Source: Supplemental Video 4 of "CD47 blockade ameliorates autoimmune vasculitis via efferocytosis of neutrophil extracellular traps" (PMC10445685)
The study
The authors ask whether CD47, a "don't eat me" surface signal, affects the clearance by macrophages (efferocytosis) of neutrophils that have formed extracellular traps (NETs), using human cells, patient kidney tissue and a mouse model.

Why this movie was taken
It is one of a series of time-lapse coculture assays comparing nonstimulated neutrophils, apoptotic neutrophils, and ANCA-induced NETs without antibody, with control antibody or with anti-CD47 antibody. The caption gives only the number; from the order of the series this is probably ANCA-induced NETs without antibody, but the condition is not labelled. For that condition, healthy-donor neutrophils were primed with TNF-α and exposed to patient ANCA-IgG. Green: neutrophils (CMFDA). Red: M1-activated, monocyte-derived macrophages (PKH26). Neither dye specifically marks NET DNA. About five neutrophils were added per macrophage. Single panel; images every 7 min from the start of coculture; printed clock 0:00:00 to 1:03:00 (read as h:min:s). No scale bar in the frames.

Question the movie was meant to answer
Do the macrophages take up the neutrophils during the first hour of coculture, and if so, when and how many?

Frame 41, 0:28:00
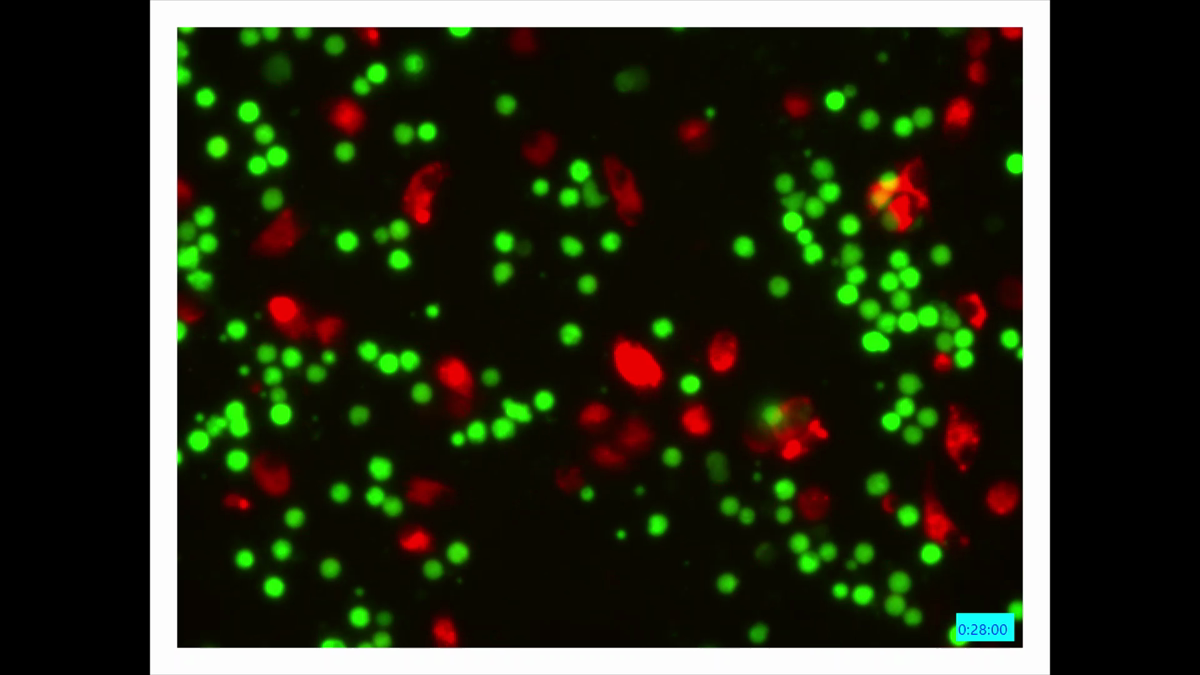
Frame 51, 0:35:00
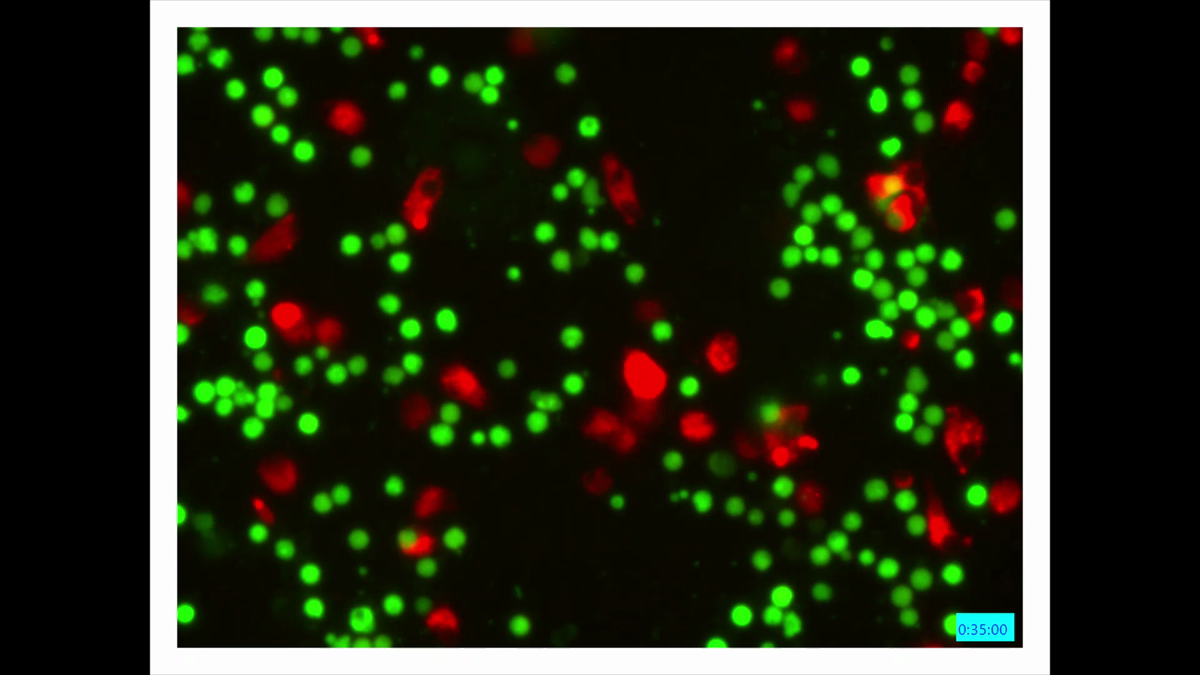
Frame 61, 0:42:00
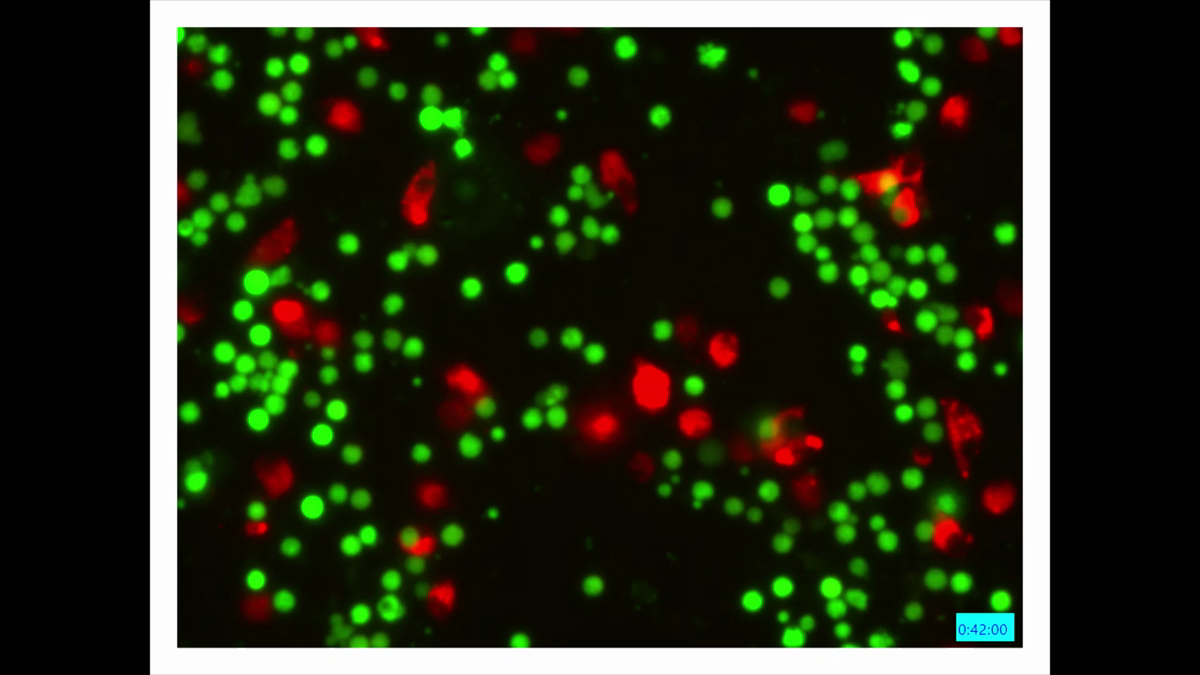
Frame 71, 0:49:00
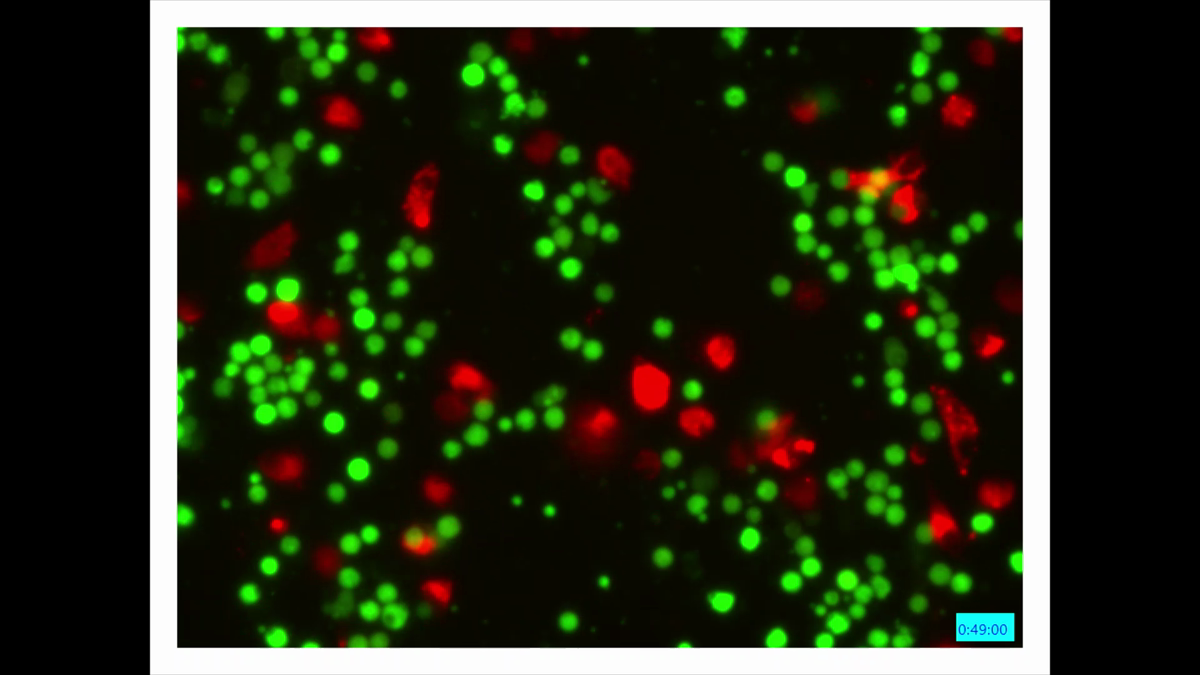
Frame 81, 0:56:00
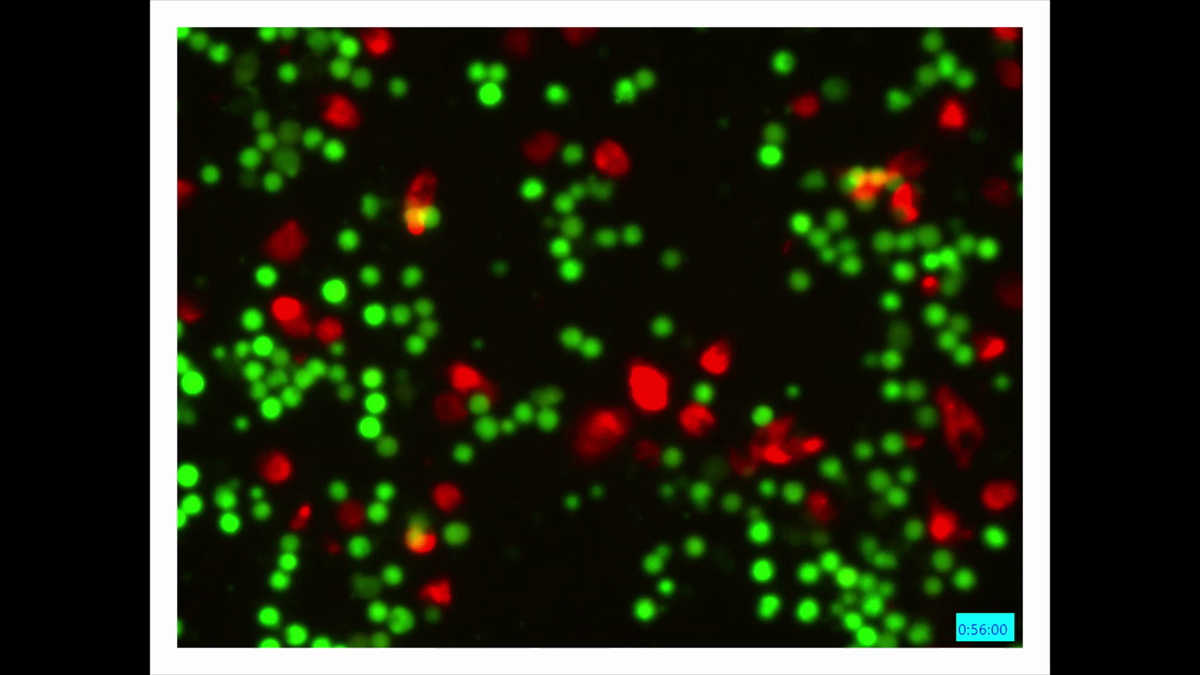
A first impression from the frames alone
Large, faint CMFDA clouds many times the area of a neutrophil. Seen: at 0:35 and 0:42 a very dim, wide CMFDA haze with a small denser centre lies beside the elongated upper-left macrophage, and neutrophils are grouped near it at 0:42-0:49. Irregular haze also appears at the lower-left edge at 0:35-0:42. A faint textured patch borders the left macrophage pair at 0:07. Inference: CMFDA binds intracellular proteins, so an expelled trap or lysed neutrophil could carry labelled protein outward and be visible without a DNA dye. A floating neutrophil far above focus could also give a symmetric haze, so the irregular and textured patches are the more telling ones.

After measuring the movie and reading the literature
Faint green clouds are probably cells out of focus
A large, dim green cloud seen in two images beside a macrophage is most likely a labelled neutrophil floating out of focus, because the same bullseye pattern appears with unstimulated control neutrophils that were not induced to release traps.

The question is whether wide, dim green clouds near trap-releasing neutrophils are trap material made visible by a dye that labels cell protein. The main cloud is real, but it behaves like the blurred image of a cell out of focus. The direct tests (refocusing, DNA dye, DNase) cannot be run on this file.

The movie holds ten images, each shown for ten frames. The cloud is in two, at 0:35 and 0:42. Brightened, it is a bullseye: bright core, dark ring, bright ring, edge. Its outer radius is 74 and then 52 px, against about 12 px for a focused neutrophil. Its summed signal is 1.6 and 1.4 times a median neutrophil in partly saturated display units, consistent with one bright cell or a small clump spread by defocus.

The control decides. Video 2 matches the nonstimulated row of Figure 3C. I fitted five bullseyes there, and a scan that did not depend on my eye found four wide matches (two had helped to build the template), against two in this movie and four, two and one in the apoptotic, control-antibody and anti-CD47 movies. Looser matches were fewest in the NET movie (16, against 23-31). Across 11 bullseyes chosen by eye, size varies twofold while the dark ring stays near 0.39 of the edge. The phase ring of the objective would explain this, but that is inferred.

Several measurements limit the case. A simple ring test fired at 63 of 600 random positions. A template from Video 2 scored 0.76 and 0.83 on the cloud and at most 0.63 at 250 random positions, but the full scan found three other places in this movie above 0.7, at small sizes among crowded cells. The template also missed one clear bullseye. Nine of 13 wide matches come at 0:00-0:14, when cells are landing, but this cloud is the latest of them. It moved about 33 px while macrophages drifted under 3 px; whether one object sank or two passed is unknown.

The irregular patches, which the first reader thought more telling, remain open. The lower-left haze is small faint bodies among crowded cells, and the 0:07 patch is a small textured glow. Similar patches occur in controls. Faint-body counts overlap, though they rise more steeply in the NET movie than in the nonstimulated one.

The passages and figures read do not discuss the clouds; Figure 3C skips those times, and the trap shown in Figure S2 has a stringy tail. That out-of-focus emitters widen and dim is known (PMC4401716).

Verdict: main cloud confirmed, trap reading not supported, artefact.

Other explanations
1. Expelled trap or lysed neutrophil carrying labelled protein, main cloud: about 4%. For: the condition is ANCA-induced NETs; signal slightly exceeds one cell; it appears late. Against: same bullseye in nonstimulated cells (4 wide matches), no strands, movement between images. 2. The 0:07 patch or lower-left haze as leaked protein: about 10%, cannot be settled. For: less symmetric. Against: similar textured halos with dark ringlets in nonstimulated, apoptotic and control-antibody movies by eye; faint-body counts per image overlap (NETs 18-65, nonstimulated 24-45), although the NET movie rises more steeply, from 18-22 in the first four images to 45-65 in the last five, and ends higher than Video 2 (65 against 45). Controls rise late too (Video 5 to 55, Video 6 to 59), so this is not specific. 3. Compression artefact: rejected for the ring, not for the dimmest glow at 0:00. 4. Lens dirt or stray light: unlikely, as position and size differ between images. 5. Dye from the macrophage: not tested; the Video 2 discs are not all beside a macrophage by eye.

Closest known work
PMC4401716 (opened): nearest paper opened. Out-of-focus emitters in widefield images become wider and dimmer and add diffuse blur. Same principle; differs in using single molecules without a phase ring or cells. PMC5423591 (opened): live confocal NETosis, with membrane rupture and mixing of cytoplasm and chromatin; makes leakage plausible, but the passages read show no CMFDA bullseye. PMC3104330 (abstract only) and PMC11501887 (abstract only): defocus used to find depth or map emitters. No paper on phase-ring shadows in cell fluorescence was found; that is standard optics knowledge. Nothing is left as new except a caution for reading this movie.

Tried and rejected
Ring finder by dark/bright ratio: not specific (63 of 600 random positions). Centre refinement by variance explained drifted at 0:42 and was redone. Random-position null (max 0.63) was too lenient: the systematic scan found 3 other matches at r>=0.7 in this movie, so small-template matches are not used as evidence. Faint fraction of free area was not consistently higher in the NET movie than in controls. Low template score is not evidence of absence.

